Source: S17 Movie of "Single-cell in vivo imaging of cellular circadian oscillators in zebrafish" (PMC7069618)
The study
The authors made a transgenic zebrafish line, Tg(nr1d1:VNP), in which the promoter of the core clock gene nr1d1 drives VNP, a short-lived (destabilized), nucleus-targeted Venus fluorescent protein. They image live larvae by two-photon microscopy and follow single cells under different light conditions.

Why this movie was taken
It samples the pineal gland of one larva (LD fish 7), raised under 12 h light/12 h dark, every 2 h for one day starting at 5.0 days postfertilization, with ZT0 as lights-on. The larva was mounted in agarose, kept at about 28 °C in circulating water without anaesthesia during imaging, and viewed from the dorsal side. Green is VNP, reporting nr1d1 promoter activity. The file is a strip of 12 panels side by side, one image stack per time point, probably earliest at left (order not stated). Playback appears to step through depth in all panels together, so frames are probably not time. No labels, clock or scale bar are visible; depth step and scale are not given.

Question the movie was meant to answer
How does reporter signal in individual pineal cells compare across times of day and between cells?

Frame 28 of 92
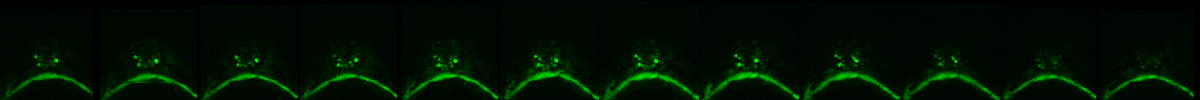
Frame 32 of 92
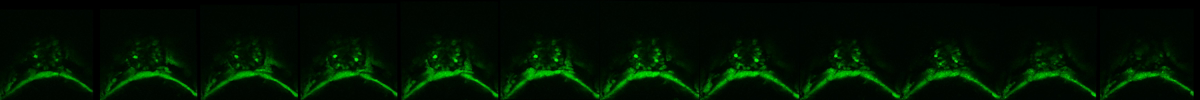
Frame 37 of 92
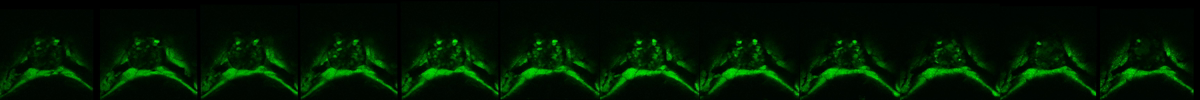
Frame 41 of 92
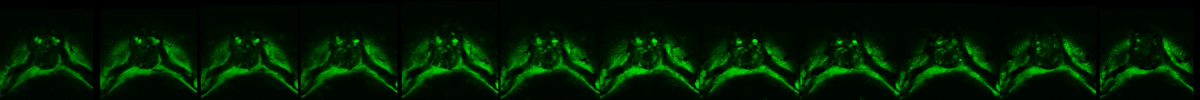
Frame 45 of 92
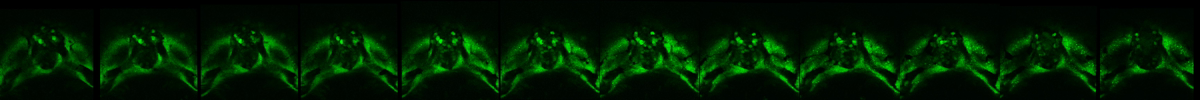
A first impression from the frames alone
Shallow and deep pineal cells may have different nr1d1 phase or duty cycle. Seen: at frames 26-30 several shallow VNP nuclei are already strong at the first three time points and stay visible to about the tenth. At frames 54-56 the gland is almost empty at those early time points, yet bright nuclei fill it at about the fifth to ninth. Both sets are weak at the last two. Inference: deep cells may switch on later, or have a narrower active window or larger amplitude, than shallow cells, giving a dorsal-to-ventral order within one gland. Graded light exposure, photoreceptor subtype or coupling could cause this. Alternative: at later time points the gland appears displaced deeper, which would also leave its deep planes empty early and filled later.

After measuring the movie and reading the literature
Late-lighting deep pineal cells: mostly a displacement artefact
In this one zebrafish larva the deep pineal cells seem to light up later than the shallow ones, but early in the day most of the deep nuclei counted (5 of 6) were brighter about three image planes higher up, and after correcting for that shift no timing difference with depth could be detected.

The finding asks whether deep pineal cells switch their nr1d1 reporter on later than shallow ones. First the limits: one larva, one day, 31 of about 58 nuclei, only six of them deep, no constant marker, and two last panels that match too poorly to judge.

What the first reader saw is there. At fixed planes the early-to-midday brightness is 0.31 in six deep nuclei and 0.54 in ten shallow ones (p=0.0047).

The reading is not supported, because a fixed plane does not hold the same cells all day. Whole stacks were aligned by the authors, yet patterns inside the gland show its deepest slab about three planes shallower in panels 1-2 than in panel 7, while the shallow slab shifts little and mostly the other way. Along this local shift, 5 of 6 deep nuclei are brighter early than at their fixed position, and the groups become 0.54 and 0.53 (p=0.96). All gland voxels even out too (0.63-0.66 against 0.65). Two checks were added. Estimating the shift without the measured nuclei gives 0.49 against 0.53 (p=0.43). Applying it in the wrong direction makes the gap larger, 0.10 against 0.53 (p=0.001). Phase shows no relation to depth before or after correction (rho 0.07 and -0.08).

Several measurements do not fit neatly. One deep nucleus of six stays dark early. Fifteen mid-depth nuclei remain low (0.35), not significantly below the rest (p=0.11). Deep nuclei stay nominally brighter late (0.84 against 0.73, p=0.18). With the nuclei left out, the panel-1 shift is one plane rather than three. The intervals are wide: a phase difference of up to about two hours is not excluded. So I claim that no depth difference is detected, not that the depths are equal.

In the second larva, S18, the same measure finds no deficit in deep nuclei (0.60 deep, 0.49 shallow at fixed planes, p=0.38) and no phase-depth relation. An earlier tracker suggested deeper-earlier phases there, but it jumps to bright neighbours, which also weakens S3. S29 was only viewed.

The source paper followed single cells after alignment and found phases near ZT12 with R=0.86, plus two baseline classes that differ in amplitude but not phase; Fig 5i-k shows the same fish. It does not plot depth in what I read. Rat SCN slices do have phase waves, but nothing comparable was detected here.

Seen: a local shift and the loss of the early difference once it is applied. Untested: whether growth, tilt or imperfect alignment causes it.

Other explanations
1. Real later phase in deep cells, about 6%. For: phase difference up to about 2 h is inside the interval (-1.3 to 2.3 h); held-out medians 12.64 versus 12.10 h. Against: no phase-depth relation at fixed planes or after correction (rho 0.07, -0.08, held-out -0.03); none in S18. 2. Real difference in relative amplitude or active window, about 7%. For: late ratio stays nominally higher in deep nuclei after correction (0.84 versus 0.73, p=0.18), and mid-depth nuclei have a low early ratio. Against: corrected early ratios equal at the two ends; corrected relative amplitude is lower, not higher, in deep nuclei (0.32 versus 0.46). Brightness class may contribute: early ratio versus mean brightness rho=0.39, p=0.029. 3. Change in optical attenuation, about 1%: does not predict a gain 3 planes higher or a worsening with the opposite shift. 4. Saturation, display or panel order, about 1%.

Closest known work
Nearest, opened: PMC7069618 (source): same fish, cells followed individually, synchronous phases and baseline-linked amplitude; it does not compare depths. PMC3162606 (opened, passages): genuine phase waves in rat SCN slices; other tissue and species, nothing like it detected here. PMC546037 (opened, passages): per3-luc zebrafish; no pineal cell positions in those passages. PMC4009245, PMC5147766: search abstracts only. Left as new: only a caution that fixed planes of this movie mislead about depth; no new biology.

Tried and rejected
Box registration including bright surrounding tissue: shifts near zero, hid the gland's own movement. Nucleus tracking from t7: rejected as evidence, because 62 random dim points were pulled to bright nuclei (120 tracked versus 15 fixed at t1). The forward-backward return of 6 of 6 deep nuclei does not cure this. Column maximum over +-4 planes without lateral shift only partly closed the gap (deep 0.43, shallow 0.53 at t1; mid 0.36-0.47). First 38-point detection included tissue. Could not run: a second day, a constant nuclear marker, subtype markers, S2 Data positions.

